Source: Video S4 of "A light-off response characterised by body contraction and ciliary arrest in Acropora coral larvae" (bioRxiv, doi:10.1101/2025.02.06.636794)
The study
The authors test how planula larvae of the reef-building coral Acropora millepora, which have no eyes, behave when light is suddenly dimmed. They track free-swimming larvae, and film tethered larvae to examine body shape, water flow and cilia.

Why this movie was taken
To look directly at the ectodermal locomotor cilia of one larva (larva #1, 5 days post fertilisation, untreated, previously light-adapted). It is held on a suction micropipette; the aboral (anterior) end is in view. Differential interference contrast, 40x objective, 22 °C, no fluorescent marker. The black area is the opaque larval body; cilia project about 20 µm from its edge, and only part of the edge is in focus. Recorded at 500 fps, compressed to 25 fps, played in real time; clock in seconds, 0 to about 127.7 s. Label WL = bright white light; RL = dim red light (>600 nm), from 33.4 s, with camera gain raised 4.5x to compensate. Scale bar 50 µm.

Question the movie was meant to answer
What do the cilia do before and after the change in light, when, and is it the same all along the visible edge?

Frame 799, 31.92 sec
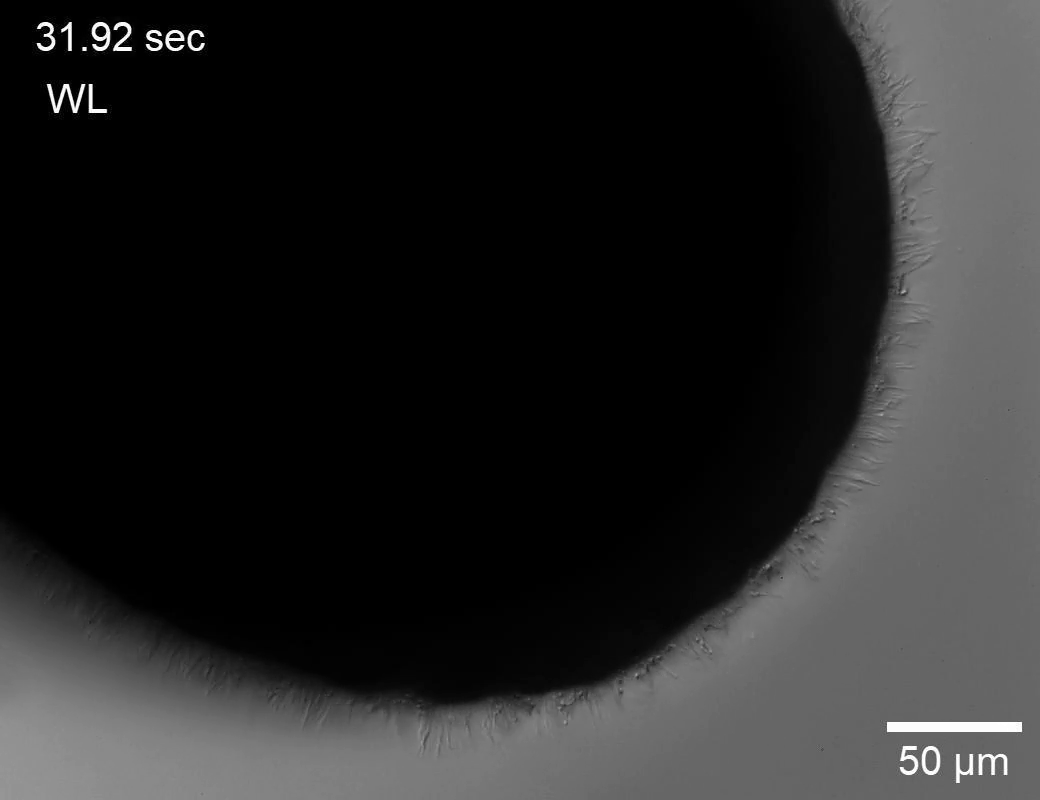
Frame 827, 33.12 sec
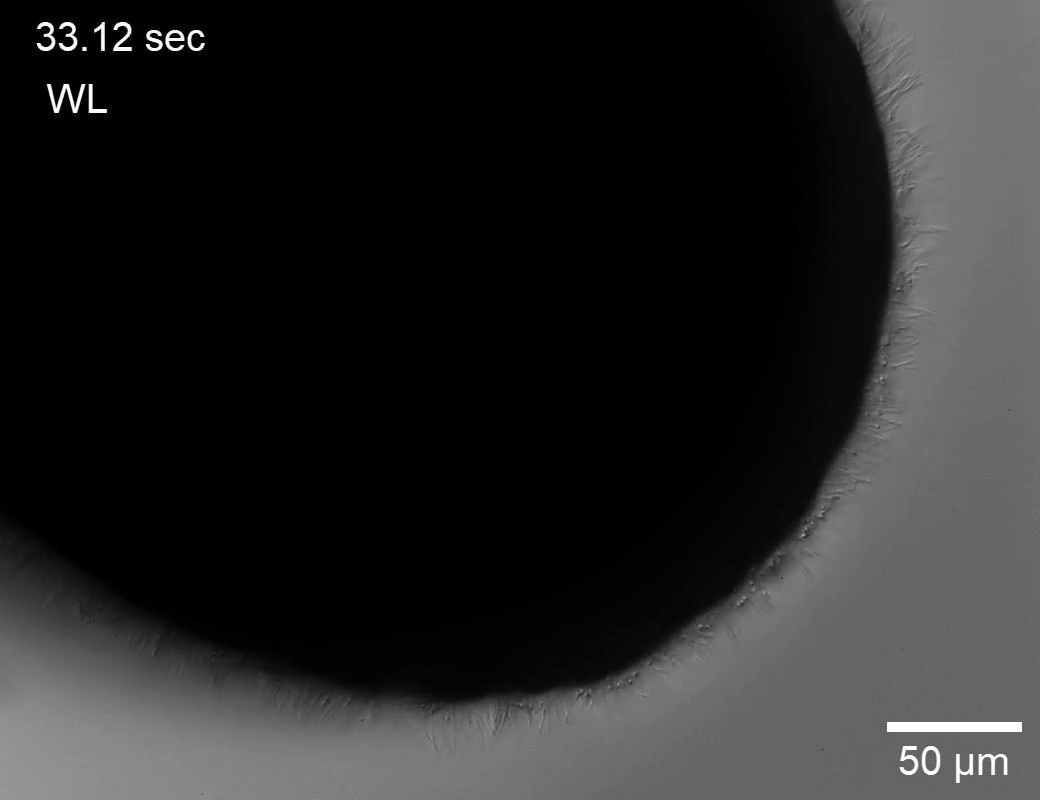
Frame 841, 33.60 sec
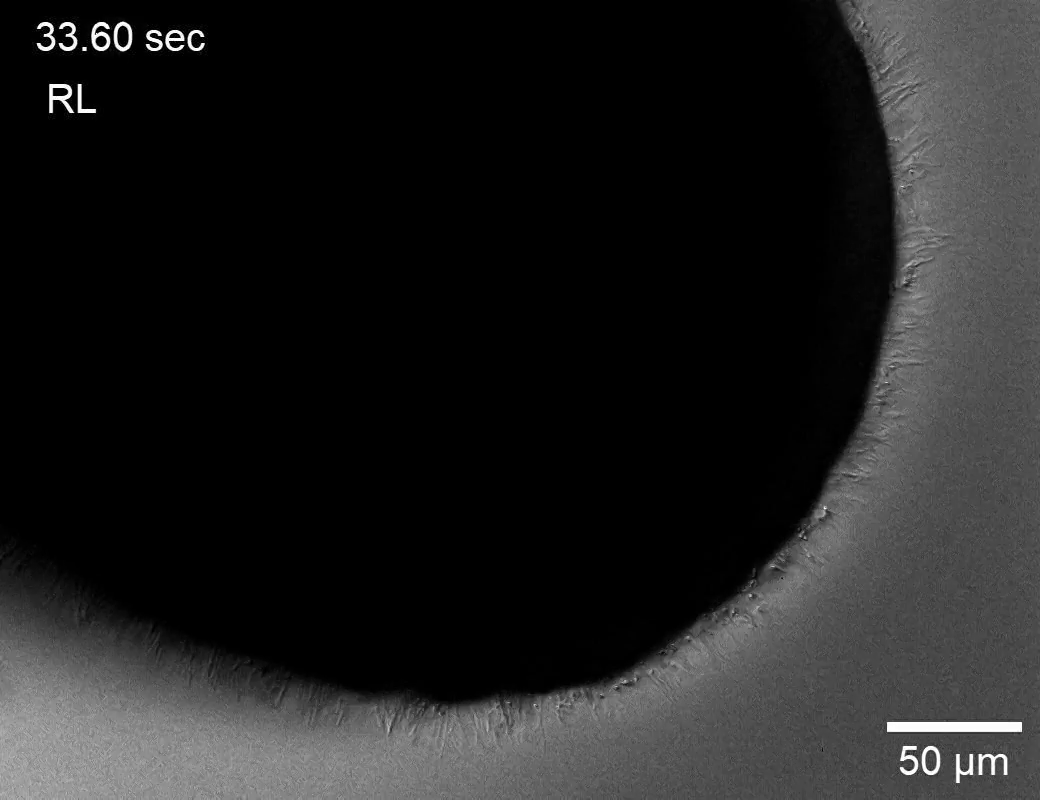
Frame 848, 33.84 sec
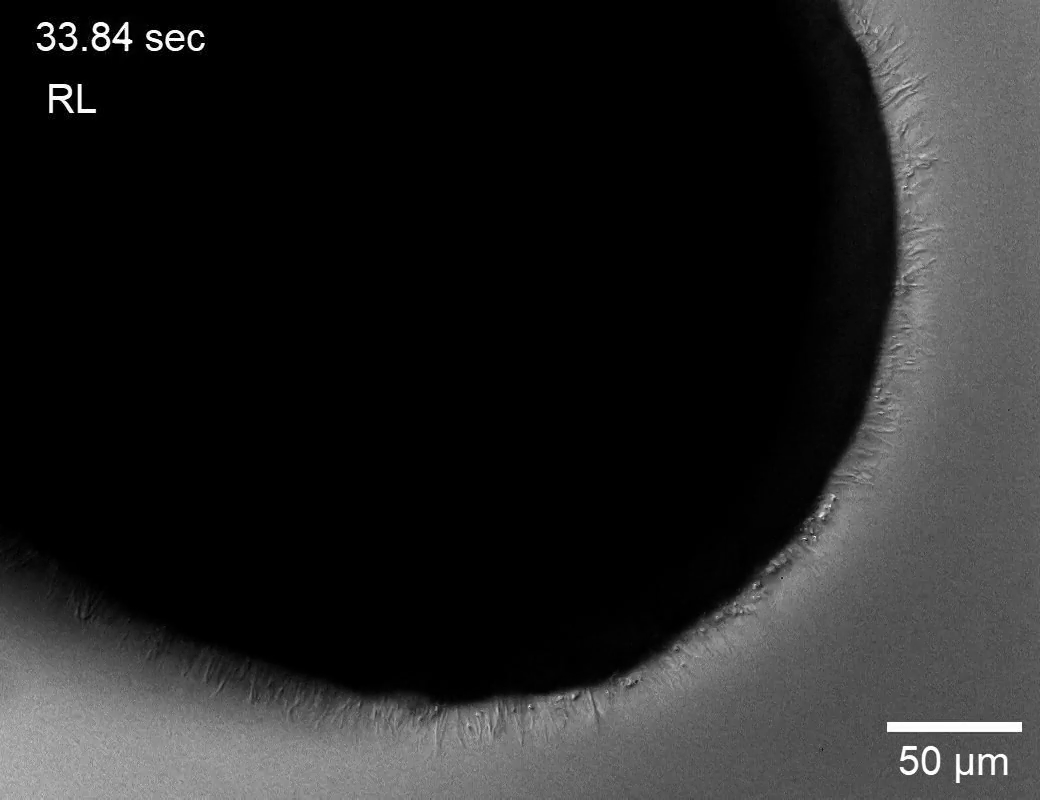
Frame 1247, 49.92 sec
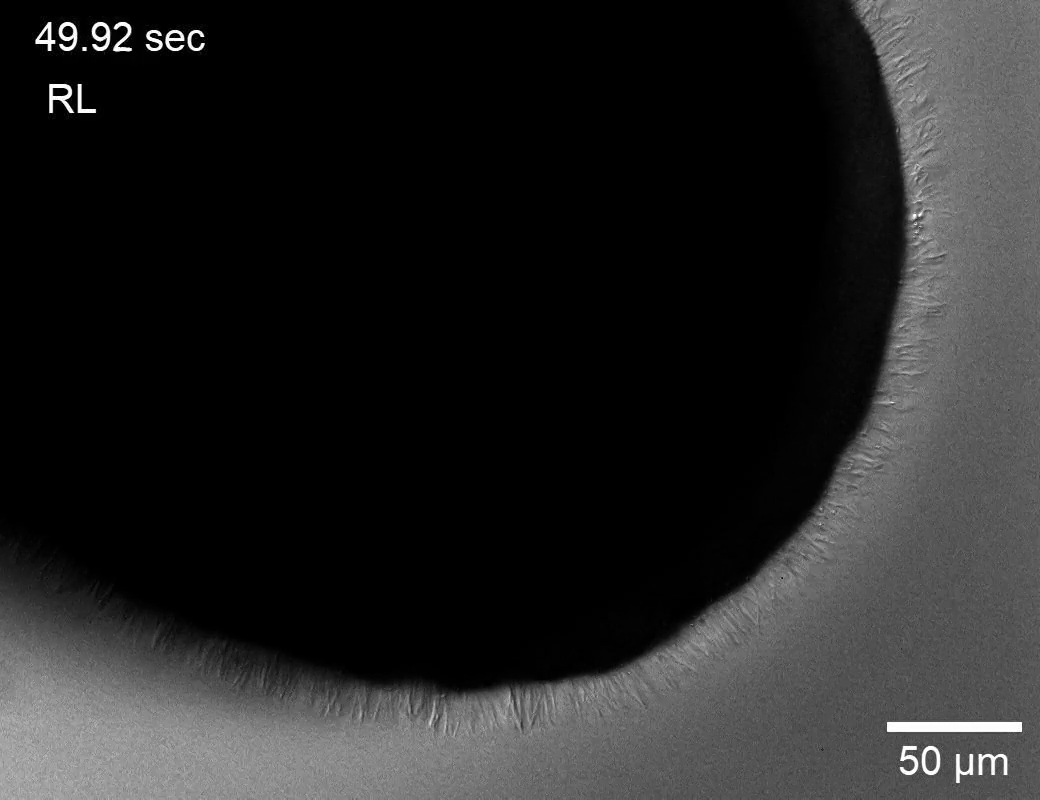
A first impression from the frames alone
Cilia arrest in an erect posture, about 4 s after dimming. Seen: cilia keep changing posture for about 3.5 s after the switch to red light. Low, bent cilia then vanish between about 37.0 and 38.4 s, and an erect brush holds its positions to about 43 s. This exceeds the white-light pauses in extent and stillness. Established: in other ciliated larvae, calcium and cyclic nucleotides can stop or restart cilia. Inference: a delay of seconds fits slow phototransduction, or a second messenger that must cross a threshold, better than a fast nerve impulse alone. A stop makes the epithelium shut off propulsion rather than only steer. One larva with spontaneous pauses cannot fully exclude coincidence.

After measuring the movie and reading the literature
Coral larva cilia stop upright after dimming
In this one coral larva, about four seconds after bright light was dimmed, the swimming cilia along most of the visible edge straightened and largely stopped; the authors report the stop themselves, and the movie adds that the cilia stand upright and still stir a little.

What could not be tested comes first: this is one larva and one dimming step, with no constant-white control, so the pixels show when the cilia stopped but not that dimming made them stop.

Coral larvae swim with cilia covering the ectoderm. The first reader saw them stop, upright, about 4 s after white light was replaced by dim red. That is correct, and it is the authors' own published result.

I unwrapped the edge and measured how alike successive frames were and how upright the cilia stood. For over 3 s after dimming nothing changed (posture 0.29 against 0.26 in white light; correlation 0.40 against 0.41), so the camera gain is not the cause. Then, between about 36.9 and 37.7 s, posture rose to about 0.6, in 15 of 16 stretches of edge within a second. Edge sharpness did not change, so neither is focus. The share of edge scored as still rose from 6% to 55%.

Some measurements limit the claim. The stop is not a freeze: a frozen image would score near 1, but the arrested edge gives 0.54 on its lower half and 0.71 on its upper half. Stillness fades by about 46 s while uprightness lasts to about 50 s. The second-largest straightening in the movie came in white light, at 12 s, without stillness, and two more came late in constant red light. A coincidence is thus possible; I estimate 15%.

Larva #2, the only other larva filmed at this scale, also arrests upright, but after 43 s. In its in-focus zone, before the body jumps, correlation rose from 0.40 to 0.84 and posture from 0.49 to 0.89; its lower zone was too noisy to use. The authors' flow traces mostly fall after dimming.

The first reader's mechanism is untested. Delays of 4 and 43 s fit slow integration, internal state or distributed signalling alike; the authors discuss seconds-long integration and slow signalling. That a stop removes propulsion is supported by their flow data. The cue may be wavelength as well as intensity, since the red filter removes all blue and green light, and a sister species responds to either.

The arrest appears in the title, text, Fig. 4 and legend and in the journal version. What remains is small: the upright rest posture, which I did not find by word search, and continued irregular change on the lower edge late in the movie.

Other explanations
1. Coincident spontaneous pause, about 15%. For: three other straightening events, one in white light, matching a blue column near -20 s in Fig. 4Aii. Against: the white-light event brought no stillness (correlation 0.43); flow falls in other larvae.
2. Camera gain or noise, under 2%. Against: no change at the switch itself.
3. Focus change, under 2%. For: slow body drift. Against: edge sharpness 0.137 before and 0.135 during.
4. Strobe aliasing of a steady beat, under 2%. Not testable on kept frames. Against: 500 fps kymograph and a common upright posture.
5. Wavelength rather than intensity as the cue: not separable and not excluded. Fig. S1C shows the red filter removes light below about 590 nm entirely and cuts the rest; A. tenuis larvae stop on white-to-long-wavelength switches. It is compatible with a light-triggered arrest and changes only the cue.

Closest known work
Nearest: PMC13245902 (opened at search terms), the journal version of the source: same larva, same 4 s arrest. Left over: only the upright posture and the residual motion.
PMC7572417 (opened at search terms): Acropora tenuis larvae slow about 10 s after a step-down and stop on white-to-long-wavelength switches. Same behaviour; the passages read measure swimming, not cilia.
PMC7017327 (opened at search terms): review of ciliary closures; in Platynereis cilia stay arrested while calcium rises. Same kind of event, not coral or light-off.
PMC5531833 (opened at search terms): spontaneous synchronous arrests in Platynereis driven by ciliomotor neurons; an annelid.
PMC5612019 (abstract only): peptides arrest Trichoplax cilia; a lead only.

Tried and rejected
Gain or noise artefact: rejected. Focus change: rejected. Duplicate frames: none in 532 intervals (first attempt failed for memory). Complete freeze: rejected, correlation well below the frozen ceiling. Travelling front in larva #1: no ordered delay along the edge at 0.24 s resolution. Aliasing: could not be tested, viewer returns only kept frames. Frame difference in Video S2: uninformative, dominated by brightness and body movement. My earlier wording that bent cilia clearly return on the lower edge was narrowed, since E there is still 0.60 at 120-127 s.

